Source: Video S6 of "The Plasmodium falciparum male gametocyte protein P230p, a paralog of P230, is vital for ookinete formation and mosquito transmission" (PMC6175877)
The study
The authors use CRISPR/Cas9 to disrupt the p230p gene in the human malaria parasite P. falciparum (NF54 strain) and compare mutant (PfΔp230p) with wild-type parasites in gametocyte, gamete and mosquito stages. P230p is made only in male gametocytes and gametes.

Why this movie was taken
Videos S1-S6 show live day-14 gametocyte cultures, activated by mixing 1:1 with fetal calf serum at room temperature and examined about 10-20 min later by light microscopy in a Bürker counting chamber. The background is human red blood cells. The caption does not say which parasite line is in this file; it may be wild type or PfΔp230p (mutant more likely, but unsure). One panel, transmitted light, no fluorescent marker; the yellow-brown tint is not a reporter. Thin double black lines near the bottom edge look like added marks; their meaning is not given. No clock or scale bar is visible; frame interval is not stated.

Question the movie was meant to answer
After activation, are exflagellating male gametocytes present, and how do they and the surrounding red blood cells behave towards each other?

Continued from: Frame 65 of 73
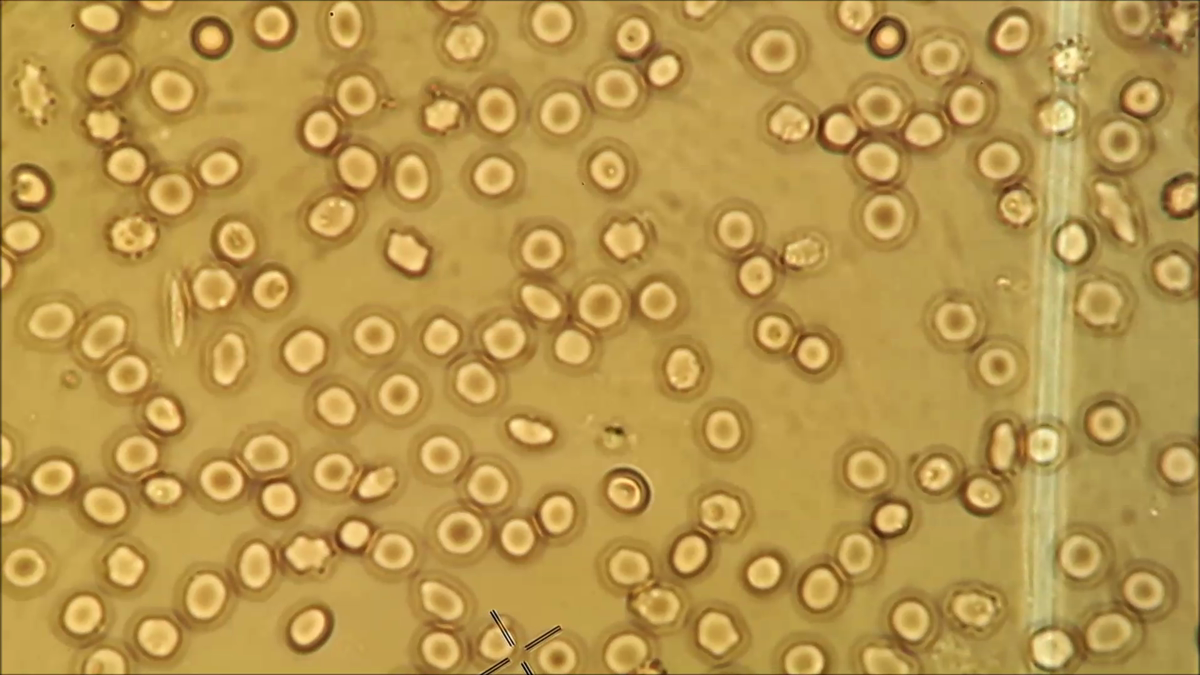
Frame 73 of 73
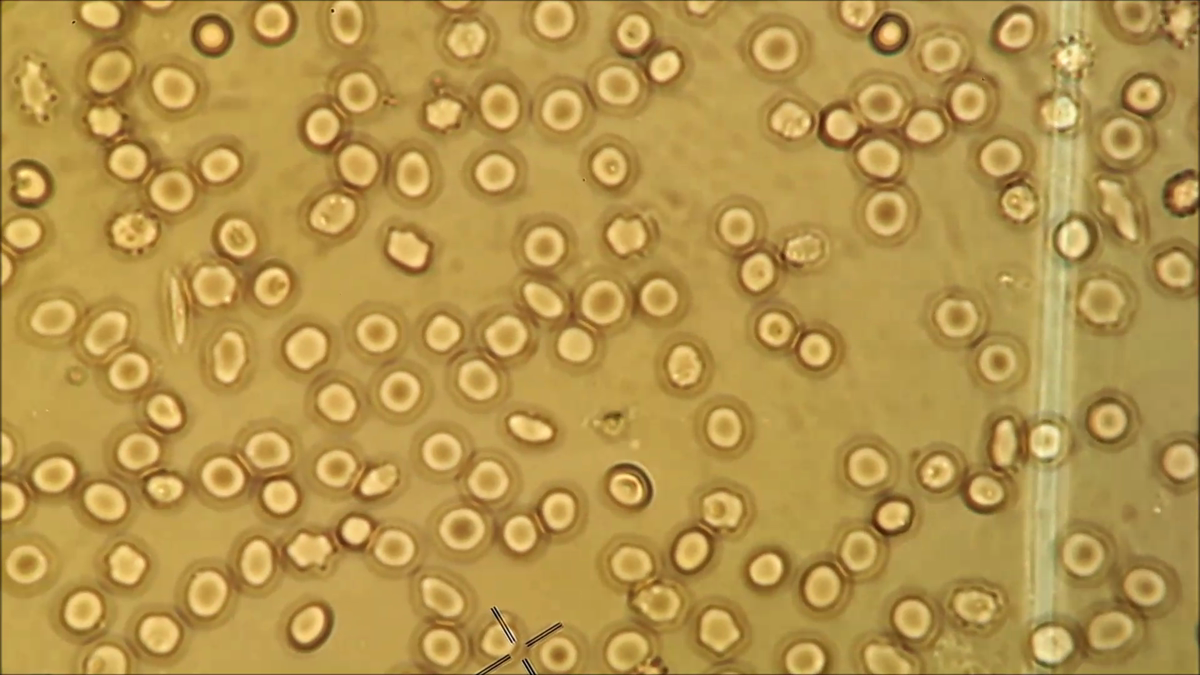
The male is still beating as the movie ends, and it is still free of red cells. A bright, beaded flagellum sweeps out in frames 66-68, projections lie on both sides in frames 69-70, and short ones remain at frame 73. The body moves farther from the cup-shaped red cell by roughly a quarter of a red-cell width and becomes paler, probably as it turns or leaves focus. The cup-shaped cell stays behind.

The other red cells share the jitter of the view and keep their partners, and the slender probable gametocyte stays pointed and unrounded beside its crenated neighbour.

Over the whole movie, then, one male exflagellates beside red cells without holding any, and no exflagellation centre forms around it. That fits a male whose gametes do not bind red cells, as loss of a male surface protein might cause. A male beating slightly above the red-cell layer, or one with few red cells in reach, could look the same. Without a known parasite line, this one male cannot assign the failure to loss of P230p.

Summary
Serum and cooling imitate the mosquito midgut. From other work, a competent male gametocyte then rounds up and releases beating microgametes, which in wild type can bind red cells and pull them into exflagellation centres. One male does the first part here. The rounded, granular body in the central clearing, with a dark clump that is probably haemozoin, sends out thin beaded flagella that change direction from frame to frame: toward the elongated red cell in frames 11-16 and 22-24, on both sides of the body in frames 59-60, and again in frames 66-70. It does not do the second part. The flagellum brushes or crosses the margin of the elongated cell, and the body comes up to the cup-shaped cell's rim near frame 52, slides along it and leaves by frames 65-73, yet neither cell is towed. Other red cells keep their partners while the whole view drifts and jitters.

The slender probable gametocyte stays pointed and unrounded throughout. The four marks at the lower edge form a crosshair, probably in the eyepiece, and do not point to a gamete. They shift with the cells and the ruled line, so the shared motion is that of the camera. Real elapsed times are unknown.

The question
The movie answers it for one male. Exflagellation is present, shown best in frames 14, 24, 59-60 and 67, and the red cells neither cluster around this male nor follow it. It falls far short of an exflagellation centre, defined in other work as an exflagellating male with more than four tightly associated red cells (PMC2851734). Two companion movies, S1 and S2, show what binding looks like, with red cells stacked in tight rosettes. In P. falciparum, males lacking the related protein P230 also fail to attach to red cells, whereas in the rodent parasite P. berghei loss of P230p had no observable effect on fertilisation (PMC2851734). The picture here would fit a P230p mutant male that makes motile gametes but cannot bind red cells. With the line unstated and one male in view, that remains an inference.

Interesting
1. The male's flagella reach red cells without holding them (frames 11-16, 22-24 and 52-56). The beating and lack of towing are clear, but true contact is not, because the flagella may pass above the cells. In P. berghei, males that formed no centres were often floating above the red-cell layer (PMC2851734). Focusing through the layer and scoring many males of both lines for attached red cells would separate a binding defect from a male out of reach.

2. The slender probable gametocyte has pointed ends and never rounds. In P. falciparum, pointed ends are typical of stage IV, whereas stage V has blunter ends, so it may be too immature to respond. I am moderately sure of the shape, but less of the stage. Giemsa staging, a sex marker and timed rounding counts would test this.

3. A few red cells turn in place while their neighbours stay still. The bright spot on the crenated cell beside the gametocyte travels round its lower margin, standing out as a spicule in frames 35-38, although that cell is far from the male, so its turning is probably thermal. The cup-shaped cell slowly turns more face-on, starting before the male comes close, but the male's beating could add to this. Comparing cells near and far from males, or activated cultures with microtubule assembly blocked, would set the passive baseline.

